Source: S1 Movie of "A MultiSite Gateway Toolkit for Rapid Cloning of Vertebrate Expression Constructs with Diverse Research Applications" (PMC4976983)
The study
The authors build a set of modular cloning vectors for vertebrate research and test examples of their use, including vectors for chemically induced dimerization, in which rapamycin binds an FRB-tagged and an FKBP-tagged protein at the same time.

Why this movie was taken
It tests the FRB vector in living cells. HEK293T cells were co-transfected with the enzyme OGT1 (O-GlcNAc transferase) fused to mCherry, FRB and an HA tag, and with FKBP fused to the nuclear export sequence of HIV REV. About 24 h later they were treated with 50 nM rapamycin and filmed on an inverted widefield fluorescence microscope. The single greyscale panel shows mCherry, so brightness reports where the OGT1 fusion is; the FKBP fusion is not shown. Rapamycin was added at time 0; whether the first frame is before or just after addition is not stated. The frames shown have no clock or scale bar, and the frame interval and scale are not given. The file has 135 frames but only about 9 distinct images.

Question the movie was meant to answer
Does the distribution of the mCherry-tagged OGT1 within the cells change after rapamycin is added, and if so how and how soon?

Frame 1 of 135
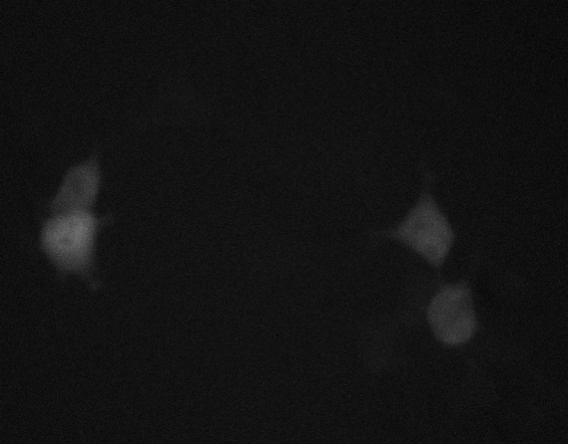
These HEK293T cells carry a drug-triggered export system. OGT1, which attaches O-GlcNAc to serines and threonines of nuclear and cytoplasmic proteins, is tethered to mCherry and FRB. Its unseen partner is FKBP carrying the REV export sequence, which is known to be recognised by the exportin CRM1 together with Ran-GTP and carried out through nuclear pores. Without rapamycin the two fusions should have little affinity for each other. Rapamycin should bridge them, lending OGT1 an export signal, and because the fusion is probably too large to diffuse quickly through the pores, export could outpace its re-import. The prediction is a nucleus that dims relative to the cytoplasm.

At this point OGT1 is in both compartments: mCherry fills the four clearly expressing cells diffusely, out into their thin processes, with no sharply emptied nucleus. The brightest cell has a small dark spot within its bright central region, probably a nucleolus excluding the fusion, which would put OGT1 in the surrounding nucleoplasm. Its dimmer neighbour has a slightly weaker centre, perhaps a nucleus already holding less OGT1, though widefield blur from cytoplasm above and below makes this uncertain. Brightness differs between cells, as expected from uneven plasmid uptake, so each cell must be its own baseline.

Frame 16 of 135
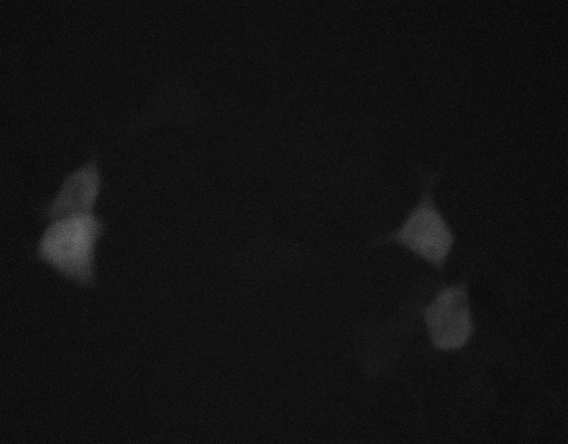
OGT1 has not clearly left the nucleus in any cell, but the brightest cell may show the first sign of it. Its mCherry was concentrated centrally around the probable nucleolus; now the signal is more even across the cell body, and that dark spot is fainter. Losing OGT1 from the nucleoplasm would do both, because an excluding nucleolus stands out only against a bright surround. The cell has also changed shape, drawing in or merging its short processes and broadening at its lower end, so altered thickness or focus could explain the same change.

The other three cells argue for caution. The dim neighbour keeps its slightly weak centre, and the pair on the other side remain diffusely filled with no distinct nuclear void. If rapamycin is already present, it still has to enter and bridge FRB to FKBP, and CRM1 must then export enough complex to outpace re-import. Little net redistribution is therefore plausible this early, though the elapsed time is unknown.

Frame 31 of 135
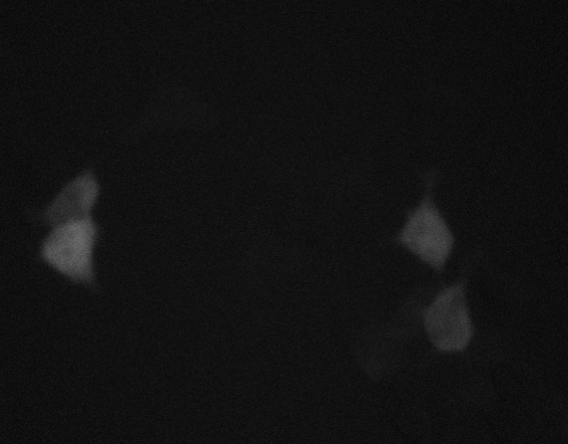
OGT1 is becoming less even in the dim neighbour, the first cell where nuclear loss looks plausible. Its weak central zone now stands out more clearly against a brighter band of mCherry along the side away from the cell's thin process, as expected if CRM1 is carrying rapamycin-bridged OGT1 out of the nucleus faster than it returns. The cell has also pulled in its upper tip, and cytoplasm piling up there could brighten that side without any export, so this remains provisional.

The brightest cell shows no nuclear void and still holds OGT1 in its nucleoplasm: the probable nucleolus is again distinguishable, about 14% dimmer than its surround against about 16% at the start, and the central signal has recovered slightly. That weakens the case that its earlier evening-out was the first nuclear loss; a change of shape or focus explains it at least as well. The other pair change little; the lower one may be slightly weaker centrally, but not convincingly. If export has begun, cells could differ because their supply of FKBP partner relative to OGT1 differs, which this channel cannot show.

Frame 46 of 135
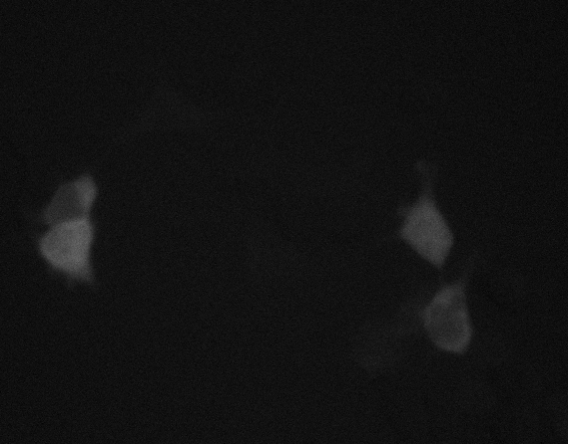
OGT1 now appears to be leaving the nucleus in two of the four cells. The lower cell of the far pair, only doubtfully weaker at its centre before, has a rounded dim region enclosed by a brighter mCherry rim, as expected of a nucleus losing OGT1 while the surrounding cytoplasm keeps it. In the dim neighbour, the weak zone now has a sharper boundary against the bright cytoplasm on one side. Local cytoplasmic piling-up explains that band less well now that a second, separate cell shows a similar pattern. Rapamycin-bridged OGT1 is therefore probably being exported by CRM1 faster than it re-enters, though without the FKBP channel this is inferred.

The brightest cell shows at most a faintly weaker interior beside slightly brighter edges, and the upper cell of the far pair stays evenly filled. The two clearest responders are the dimmer expressers, so perhaps less OGT1 leaves fewer molecules for a limited FKBP partner or export capacity to move; thicker cytoplasm could also mask nuclear loss in the brighter cells.

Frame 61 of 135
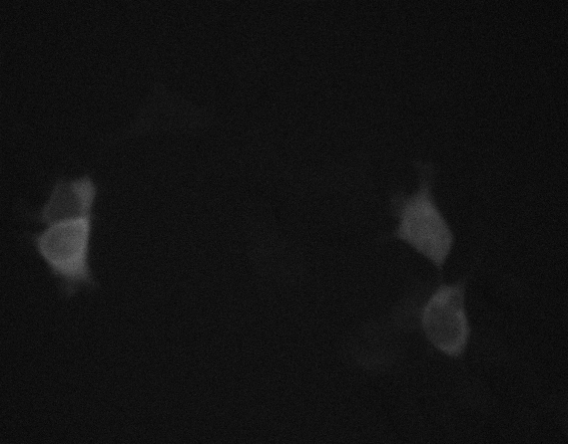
The brightest cell has now joined the responders, so nuclear loss of OGT1 is visible in three of the four cells. It has gone from central enrichment, through an even fill, to a rounded dim region ringed by brighter mCherry. That inversion, in the part of the cell where its probable nucleolus lay, is hard to explain by shape alone and fits progressive export of rapamycin-bridged OGT1 by CRM1. Uniform bleaching would dim the cell without creating a rim.

The lower cell of the far pair has deepened its nuclear void within a more continuous cytoplasmic rim, while the dim neighbour largely holds its earlier pattern, perhaps nearing a balance between export and re-entry.

The upper cell of the far pair remains filled, although it is dimmer than the brightest cell. My earlier idea that OGT1 level sets the response is therefore insufficient; this cell may have little FKBP partner, or overlying cytoplasm may hide its nucleus.

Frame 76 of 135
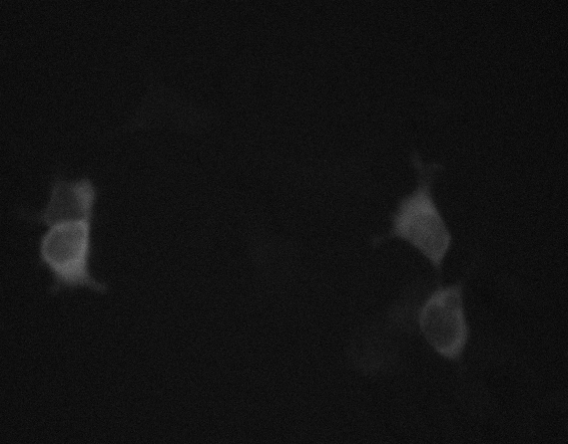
OGT1 is still leaving the nucleus of the brightest cell and of the lower far cell, and the one apparent holdout is probably starting to respond. In the brightest cell the void is darker and more sharply bounded, with a nearly complete cytoplasmic rim of mCherry, so export was still outpacing re-entry over this interval. The lower far cell's nucleus has lost roughly a fifth of its remaining signal while its rim has not dimmed, so it too is still short of balance. Only the dim neighbour changes little, consistent with export and return there being close to equal.

The upper cell of the far pair now has a slightly weaker rounded zone toward its lower side, beneath brighter cytoplasm. It therefore looks delayed rather than unresponsive, which weakens my suggestion that it lacks FKBP partner; a smaller supply, or thicker cytoplasm hiding early loss, could explain the lag.

The brightest cell and the upper far cell have also extended thin processes, so both keep remodelling their edges. Shape change alone would not readily produce similar rounded voids in separate cells.

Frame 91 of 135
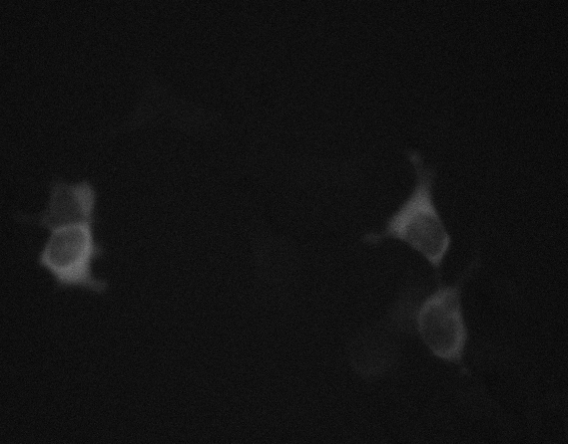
The upper cell of the far pair has now clearly lost nuclear OGT1, so all four cells show the response. Its slightly weak zone has become a sharply bounded oval void, with mCherry concentrated in the cytoplasm toward its upper process and in a thin rim around part of the rest. The signal over its nucleus fell by about a third in this one interval, the steepest drop seen in any cell. If rapamycin bridging drives this, the cell must contain enough FKBP partner for net export, so its earlier fill was a delay. The cell has also become more tapered and concave; thinning cytoplasm over the nucleus may have helped expose the void, making the change look more abrupt than the export was.

The brightest cell's void deepens a little further as its rim brightens, so net export there is slowing but had not stopped. The dim neighbour and the lower far cell change least, which supports an approach to balance between export and return. The voids remain brighter than background, from residual nuclear OGT1, out-of-focus cytoplasm or both, so complete clearance cannot be claimed.

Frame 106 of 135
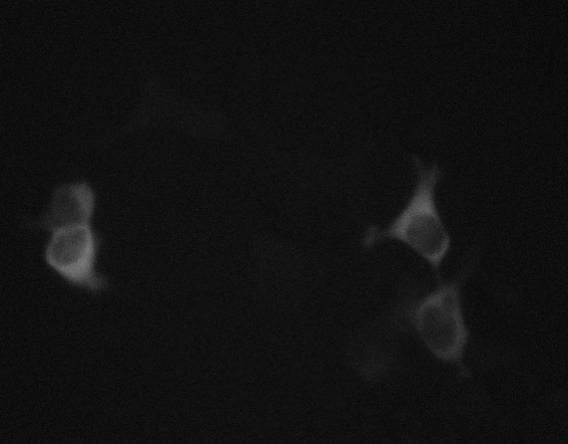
OGT1 is now held out of the nucleus in all four cells, with little further net redistribution. Each void persists inside its mCherry-rich cytoplasm; the upper and lower cells of the far pair may each be slightly darker there, while the other two are steady. If rapamycin still bridges FRB to FKBP, CRM1 export and re-entry are probably close to balance, although stable images cannot distinguish continued cycling from OGT1 simply staying in the cytoplasm.

The brightest cell offers a useful test: it has drawn in its outer corner and tapered toward its lower process, shifting its cytoplasm, yet the rounded void keeps its outline. A nuclear boundary explains that better than a chance thin spot in the cell. The upper far cell likewise remodels its process tips without refilling its nucleus.

The upper far cell's total mCherry also rises, by roughly a tenth over this interval and by more than 30% since the start. Redistribution cannot raise a cell's total, so this cell is probably still making the fusion, and its bright cytoplasm may be partly new OGT1. The lower far cell's rim is slightly dimmer, but its total is nearly unchanged as the cell spreads over a little more area, so thinning suffices and there is no sign of OGT1 returning.

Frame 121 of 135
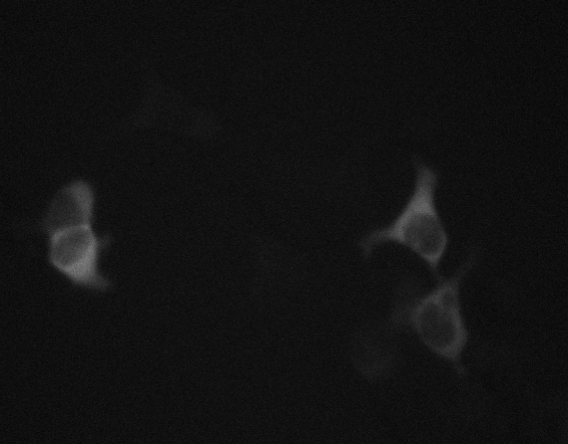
OGT1 remains held out of the nucleus in all four cells, with no convincing further loss and no clear sign of return. The response has therefore held close to a plateau since all four cells developed voids, as expected if rapamycin-bridged OGT1 is still exported by CRM1 about as fast as it re-enters. The upper far cell's total mCherry rises again without refilling its nucleus, so any newly made OGT1 is also kept mainly cytoplasmic.

The cells keep remodelling around this stable pattern. The brightest cell keeps its width and the reach of its lower process but extends a small side protrusion; its nucleus looks more tilted and angular, probably deformed along with the cell, yet stays ringed by mCherry-rich cytoplasm. The dim neighbour tapers at its top without refilling its void, and the upper far cell strengthens its side process.

The lower far cell now shows a second, smaller dim compartment near its upper process, more distinct than before. It could be a vacuole or a nuclear lobe, so a dim area alone does not identify a nucleus; the main voids are more secure because they developed in all four cells and persisted.

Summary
The system makes OGT1's location depend on a drug. Rapamycin should bridge OGT1–mCherry–FRB to FKBP carrying the REV export signal, which is known to recruit CRM1 with Ran-GTP for export (PMC4360530). Export must work against return: in HeLa cells OGT has its own nuclear import signal, bound by importin α5 (PMC5054401). No clock is given, so timing here is by frame number, and the nine distinct images make it coarse.

At frame 1, OGT1 appeared to fill nucleus and cytoplasm in all four cells. The brightest cell looked more even by frame 16, but its probable nucleolus still stood out at 31, so early loss there is doubtful. Nuclear loss became plausible in its dim neighbour by frame 31, probable in the lower far cell by 46 and visible in the brightest cell by 61. The brightest and lower far cells kept losing nuclear signal through 76; the upper far cell weakened slightly at 76 and showed a distinct void by 91. From then to frame 121 the pattern changed little while the cells kept changing shape. Export probably came to outpace re-entry, then approached balance with it, leaving OGT1 mainly cytoplasmic. Signal over the nuclei ended roughly a third to a half below its starting level; the rest could be residual protein or out-of-focus cytoplasm.

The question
Yes: OGT1 shifts from a diffuse nuclear and cytoplasmic distribution to nuclear depletion with brighter surrounding cytoplasm. The movie answers this part clearly. Compare frame 1 with 61, where three cells respond, and with 91 and 121, where all four do. Bleaching does not explain it, because total mCherry does not fall generally. "How soon" is answered only partly: the first plausible loss is at frame 31, clear voids appear between 46 and 91, and these cannot be converted to minutes. That rapamycin causes the shift through FKBP and CRM1 is inferred, because the movie has no untreated control or FKBP channel, and frame 1 may already follow drug addition. Complete nuclear clearance is not shown.

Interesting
1. The cells respond out of step. Total brightness does not predict the order, since the upper far cell lags behind the brighter cell, but the starting ratio of nuclear to cytoplasmic signal does: the dim neighbour starts lowest and responds first, then the lower far cell, the brightest and the upper far cell. A larger nuclear pool might take longer to export, the earliest cells might have begun before frame 1, or thick cells might simply look bright at the centre. With four cells this is only a lead. Tagging FKBP with a second fluorophore and imaging confocally from before drug addition would relate partner-to-OGT1 ratio to export rate.

2. The upper far cell, the last to respond, gains over 30% in total mCherry, while the totals of the others change little. Continued synthesis is the likeliest source, and extra FRB target could help explain its lag. The gain is fairly secure, its cause is not. Blocking translation before rapamycin would test it.

3. The lower far cell develops a second, smaller dim compartment near its upper process, only hinted at earlier and distinct by frame 121. It could be a nuclear lobe, micronucleus or vacuole. The compartment is fairly clear, its identity is unknown. A DNA stain with a lamin or lysosomal marker would separate these, and drug-free cells would show whether rapamycin matters.

